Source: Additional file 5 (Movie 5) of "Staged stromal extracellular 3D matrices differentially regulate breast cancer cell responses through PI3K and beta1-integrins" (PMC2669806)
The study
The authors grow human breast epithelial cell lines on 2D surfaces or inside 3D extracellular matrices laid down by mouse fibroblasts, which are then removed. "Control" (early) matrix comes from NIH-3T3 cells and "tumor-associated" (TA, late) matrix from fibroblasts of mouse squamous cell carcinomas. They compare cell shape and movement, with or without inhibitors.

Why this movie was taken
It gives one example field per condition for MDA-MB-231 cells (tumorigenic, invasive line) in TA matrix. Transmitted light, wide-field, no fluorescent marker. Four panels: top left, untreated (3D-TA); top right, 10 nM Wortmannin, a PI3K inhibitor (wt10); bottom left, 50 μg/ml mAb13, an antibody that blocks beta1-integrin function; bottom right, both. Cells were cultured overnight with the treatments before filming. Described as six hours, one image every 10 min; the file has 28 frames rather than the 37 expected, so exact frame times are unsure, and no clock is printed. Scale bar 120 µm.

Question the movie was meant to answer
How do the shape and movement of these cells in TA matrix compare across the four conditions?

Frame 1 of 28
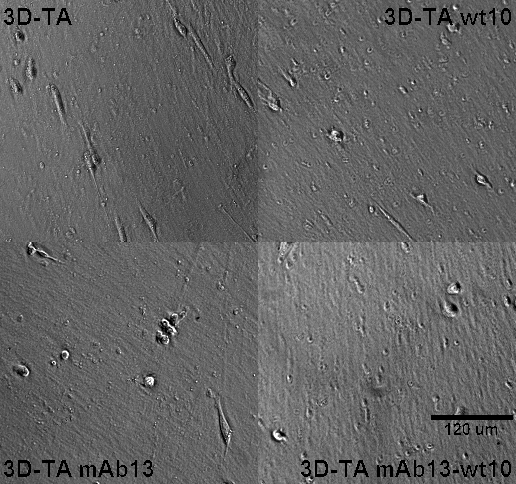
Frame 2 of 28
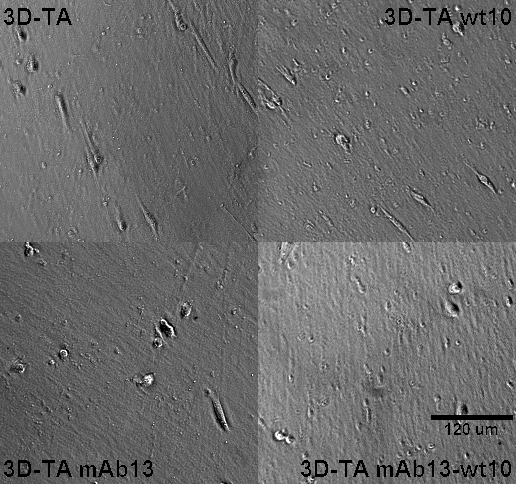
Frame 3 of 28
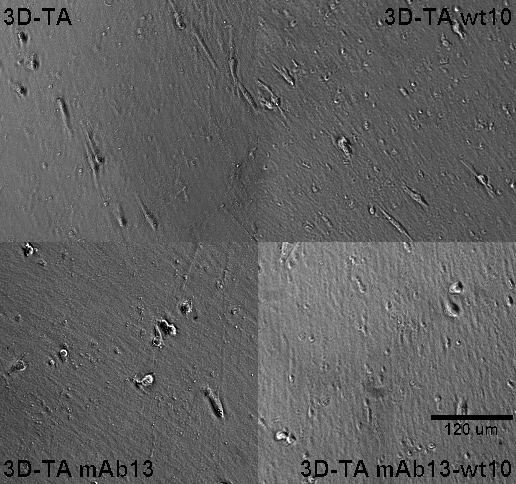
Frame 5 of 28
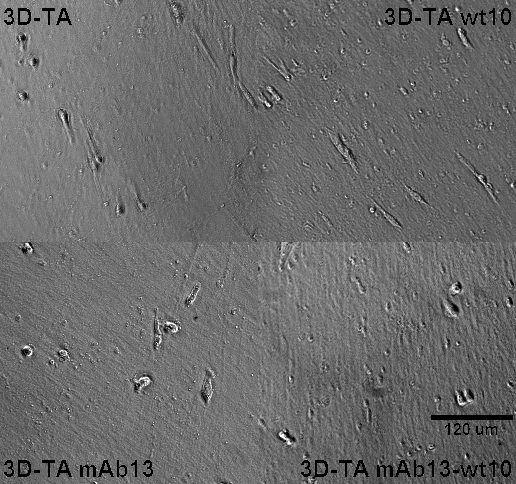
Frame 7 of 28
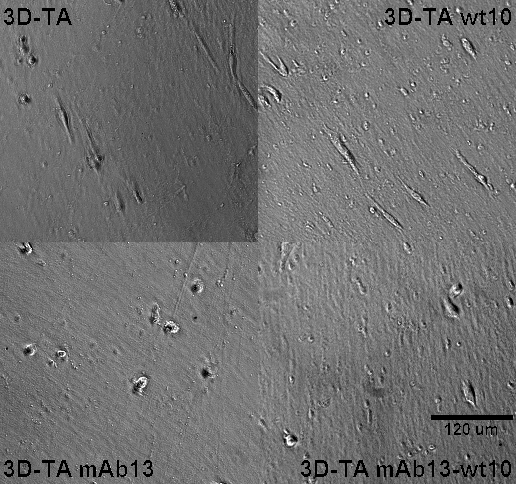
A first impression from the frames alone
Travel direction survives repeated collapse of cell shape when beta1-integrin is blocked. Frames: the mAb13 cell rounds up and re-extends several times (collapsed near frames 4, 7, 10; spindle near 5, 8, 9), yet nearly every cycle leaves it further along the same course, roughly 200 µm in total before it stops near frame 20. The double-treated cell also keeps one general heading through ragged, oval and compact forms. Established: migrating cells usually need a maintained front-rear axis, and losing spread shape can erase it. Inference: these cells keep a polarity memory that does not require stable beta1 adhesions or a spindle (rear-localised actomyosin, centrosome or nucleus position), or they follow an external cue such as a matrix gradient. Shape instability with a stable heading is a more specific behaviour than 'beta1 block rounds cells'. It rests on only two cells.

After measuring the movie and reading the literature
Blocked cells keep heading, beside a visible strand
Two selected breast cancer cells with their main adhesion receptor blocked travelled about 200 µm on a roughly steady course while changing shape, but they did not clearly lose their front, and one of them ran near a thin strand that was there before it arrived.

The tests the mechanism needs cannot be run here: there is no polarity marker, no myosin or ROCK inhibition and no image of the matrix. The pooled movement data also lean against a general rule. What follows concerns two selected cells.

The observation holds for 2 of 2 named cells. The mAb13 spindle cell moves 223 µm net along 257 µm (ratio 0.87) before stalling near frame 20, while its elongation falls and recovers several times. Three of five shortenings (frames 4, 10, 12) leave heading within about 16°. At frame 7 it steps sideways, and around frames 14-15 it bends by about 35°. The double-treated cell goes 194 µm with equal straightness but is compact for most of the time. The background is static.

'Collapse' overstates it. In enlarged frames the short mAb13 cell still has a ragged lamella forward and a dense body behind. That is what extension of the front and retraction of the rear look like. If the front is not lost, no hidden memory is required.

One of the two cells also had a visible candidate cue. A thin straight strand at 88-90° lies ahead of and beside the mAb13 cell in frames 2-6, and is the strongest line in that panel present early and missing late (0.81 against 0.44). The cell centre lies within 10 µm of it in 7 of 21 frames, and the sharp turn at frames 7-8 points to it, although that step is partly a thresholding shift. For the other 14 frames the cell is further away, up to 24 µm. The strand's loss is clear in one stretch only. Guidance is therefore a guess, and the strand could be matrix or an old trail.

Straight treated cells are a minority: 4 of 15 automatic tracks in TA panels with mAb13 and 1 of 6 in control matrix. Headings in the mAb13 panel are scattered, against a field-wide gradient. Across all mAb13 panels compact frames turn more than extended ones (26° against 12°); in TA panels alone 23° against 16°, no clear difference.

The paper reports that mAb13 lowers directionality and alignment in this matrix. Figures 5 and 7 still show a directional minority. It does not relate turning to shape. The nearest known work I opened is PMC6863396, where rear-retraction feedback gives directional memory in 3D matrix; fibre guidance of single cells is in PMC8956187.

What remains new is small: persistence through shortening in two beta1-blocked cells, with cause untested.

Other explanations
1) Intrinsic polarity memory independent of beta1 and of a cue: about 15%. For: small turns at f10 and f12; 1 of 2 cells has no identified strand. Against: polarity not visibly erased, so no memory is needed; 2 of 5 shortenings do change course; no marker.
2) Selection of the straightest cells from a near-random population: about 20%. For: paper's directionality falls to 18-19%, the 2D level; only 4 of 15 automatic TA+mAb13 tracks are long and straight; other manual mAb13 tracks have net/path 0.14-0.82 with scattered headings; keeping one of two directions along an axis several times is unremarkable when 2 of about a dozen cells are picked. Against: small angles at 3 of 5 shortenings.
3) Field-wide gradient or flow: about 3%. Against: nine net headings in the mAb13 panel are 84, 38, 52, -50, 64, -172, -53, 112, 175°.
4) Drift, focus or segmentation artefact for the whole course: about 2%. Debris is static; the f7-8 step alone is partly segmentation.

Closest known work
PMC2669806 (source, opened): same cells; reports the opposite population trend, loss of direction; no turn-by-shape analysis.
PMC6863396 (opened, passages): nearest known. Fast cancer cells in cell-derived and other 3D matrix alternate front protrusion and rear retraction, with caveolae/RhoA rear feedback giving directional memory. Same: retraction cycles with persistence in fibroblast matrix. Left as new: only that it is seen in 2 beta1-blocked cells.
PMC8956187 (opened, passages): single HT-1080 cells align collagen fibres and persist along them. Same: linear cue and persistence. Differs: collagen, no beta1 block in passages read.
Abstract only, not opened: PMC8963884 (nucleus-Golgi axis and persistence), PMC4328143 (persistent stable-bleb migration), PMC5662575 (contact guidance under myosin inhibition).

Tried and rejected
Drift and shared upward bias rejected. Texture axis: about 138° in the mAb13 panel, not the course; shading biases it. No strand assigned to the double-treated cell; 90-92° hits in that panel may be pixel-column pattern, a caution for any exactly vertical line, though the mAb13 strand is visible frame by frame. Its robust z per frame is only 2.8-4.2 at y=95-125. Turning at compact vs extended frames: TA mAb13 panels 23 vs 16°, p=0.19; all mAb13 panels 26 vs 12°, p=0.005, i.e. compact frames turn MORE, against persistence through rounding (steps not independent, small-step noise). At sharp shortenings 68% of TA mAb13 turns are under 45° (n=19) against about 80% otherwise.

